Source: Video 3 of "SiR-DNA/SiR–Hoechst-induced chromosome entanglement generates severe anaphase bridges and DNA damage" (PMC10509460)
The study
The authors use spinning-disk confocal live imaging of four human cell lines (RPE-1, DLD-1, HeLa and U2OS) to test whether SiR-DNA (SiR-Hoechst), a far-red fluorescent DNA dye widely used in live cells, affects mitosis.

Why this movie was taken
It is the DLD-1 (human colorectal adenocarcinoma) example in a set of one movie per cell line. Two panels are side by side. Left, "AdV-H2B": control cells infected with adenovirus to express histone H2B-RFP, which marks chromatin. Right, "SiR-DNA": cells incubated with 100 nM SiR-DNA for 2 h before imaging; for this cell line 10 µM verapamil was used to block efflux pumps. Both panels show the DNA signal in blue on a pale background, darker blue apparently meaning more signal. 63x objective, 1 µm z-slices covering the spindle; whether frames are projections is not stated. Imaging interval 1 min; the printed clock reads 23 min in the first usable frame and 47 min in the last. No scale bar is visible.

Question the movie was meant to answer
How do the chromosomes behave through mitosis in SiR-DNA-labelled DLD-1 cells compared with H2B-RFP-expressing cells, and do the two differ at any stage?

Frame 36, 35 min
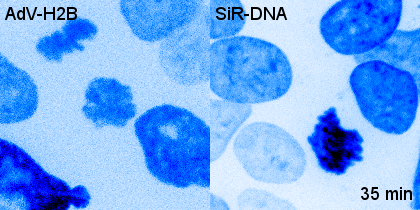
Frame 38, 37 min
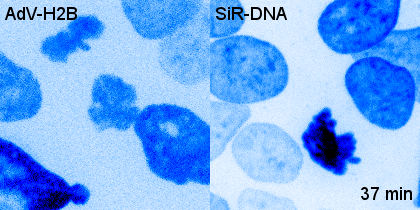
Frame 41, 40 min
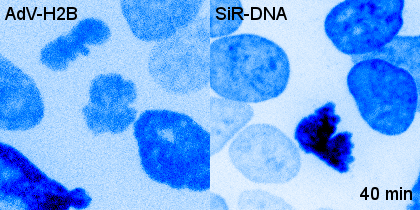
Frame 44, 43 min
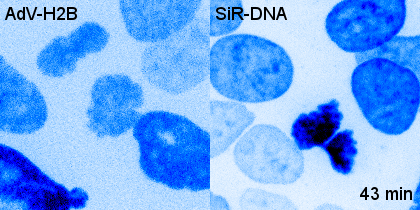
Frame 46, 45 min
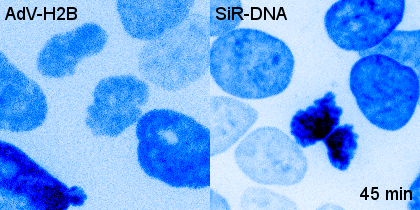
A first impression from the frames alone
Cleft advances gradually from one flank through undivided chromatin. Seen: a notch at 36-37 min becomes a narrow cleft by 40 min and nearly crosses the mass by 43 min, with a late, smaller indentation on the other side. Its facing edges are smooth. Inference: a furrow probably ingresses about 4-6 min after probable anaphase onset although sisters have not parted, so cytokinesis is not waiting for segregation. No membrane is marked. If it is a furrow, it moves or severs a large chromatin mass, which raises the question of how much force it can exert and whether it cuts DNA.

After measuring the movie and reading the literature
Dividing cell pinches a tangled chromosome mass
In one dye-treated cell whose chromosomes stay tangled at division, a slit opens first from one side and narrows the joined chromosome mass to a thin neck without visibly cutting it, probably because the cell's ordinary division furrow is pressing in, though the furrow itself was not labelled.

First, what is missing: no membrane, cortex or myosin is labelled, furrowing was not blocked, and this cell was not stained for damage. The one substitute available, the faint dye haze of the cytoplasm, did not reveal the cell outline in this movie. That a furrow makes the cleft is therefore inferred.

The cleft itself is real. In this SiR-DNA-labelled DLD-1 cell the plate broadens at about clock 32-33 and a notch appears on the right flank by 35. It stays about 8-10 px deep through 36-39, then runs inward. The neck falls from 24 to 9 px between 40 and 42, and to 3.5 px at 43 with a stricter threshold. With the loosest threshold the narrowing is small, 27.7 to 21.2 px, because the slit is close to the resolution limit. A second indentation follows opposite and ends equally deep. So the advance is a pause followed by rapid narrowing, and after 43 the cleft partly refills, the strict-threshold neck widening to 12-15 px. The mass remains one connected object throughout; no cutting is seen.

By eye, a waist appears in the joined chromatin of the treated cell in five of five other movies, but starts clearly on one side in only two (V4, V6). V1 is symmetric and V5 reopens. These cells were selected as severe examples. Controls show none, a weak negative since their chromatin had already parted.

Independent signs of cell pinching come from three other cells, all U2OS. In Video 6 the tubulin haze splits into two bodies with a gap facing the notch. Fig 4A shows a pinched midzone and waisted cell outline where the chromatin narrows, and Fig S2 shows tubulin converging there. I put a furrow in Video 3 at about 0.8. Hinge-like poleward pulling, and tilt in projection, remain possible. 'Undivided' overstates: all centromeres had separated in about 75% of such U2OS cells, so it is mainly arms that stay joined.

The source paper, the only one opened, pictures this cell and cleft in Fig 1A and says cytokinesis is obstructed. It raises gamma-H2AX as a consequence but does not separate furrow damage from spindle pulling or the light-activated dye. It does not describe the one-sided start, pause or refilling. Abstracts indicate that conflict between cytokinesis and tangled DNA, and one-sided furrowing, are known.

This is probably an ordinary furrow acting on an abnormal substrate. What is new is a time course in one cell, and its mechanical meaning is untested.

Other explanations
(a) Poleward pulling opens the sister masses like a hinge, no furrow. For: the cleft begins as a wide V, and centromeres do separate in most such U2OS cells. Against: spindle elongation is strongly impaired in RPE-1 and U2OS (not measured in DLD-1), and the late cleft is a narrow slit with apposed edges. 0.1 alone; it may assist.
(b) Projection or tilt of overlapping lobes. For: projection status is unstated, the plate re-orients, and refilling would fit a rotation. Against: waists in five other treated cells. 0.07.
(c) Indentation by the neighbouring nucleus. For: it lies near the notch at 32-36. Against: it does not enter the slit, and the second indentation is on the opposite flank. 0.03.
(d) Refilling after 43: furrow relaxation, or spreading chromatin (area 1954 px at 36 to 2546 at 47) over a sub-resolution slit. Not distinguishable.

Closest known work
Nearest paper opened: PMC10509460 (the source, read). Same cell and cleft pictured, cytokinesis said to be obstructed; left as new are only the one-sided start, the pause-then-narrowing time course and the partial refilling, in one cell. No other paper was opened; the following rest on search abstracts.
PMC4686863 (not opened): ICRF-193-treated PICH-null avian cells show sister non-disjunction and frequently abort cytokinesis; same conflict, different cause.
PMC5633387 (not opened): cytokinesis is deleterious to transient topoisomerase II deficiency in budding yeast.
PMC12013513 (not opened): unilateral furrowing in the C. elegans zygote; no chromatin obstacle.
PMC10131833, PMC8699595 (not opened): chromatin bridges trapped in the cleavage plane delay cytokinesis or abscission and sometimes break; thin bridges, not a whole mass.
PMC5962532 (not opened): SiR-Hoechst induces DNA damage responses.
Because these were not read, a closer precedent cannot be excluded.

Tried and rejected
Contrast-stretching the cytoplasmic SiR-DNA haze in Videos 3 and 4: cell outline not readable, so a negative for the furrow claim in those cells. Neck widths before clock 40: discarded, the minimum chord jumps between chromosome arms. Severing: not seen, but a thin break would be below resolution. Lobe intensity as DNA content: rejected because of saturation and recolouring. Notch kinetics were not measured in V1, V2, V4, V5 or V6, and V5 tubulin was viewed but not analysed, so the pause is unreplicated.

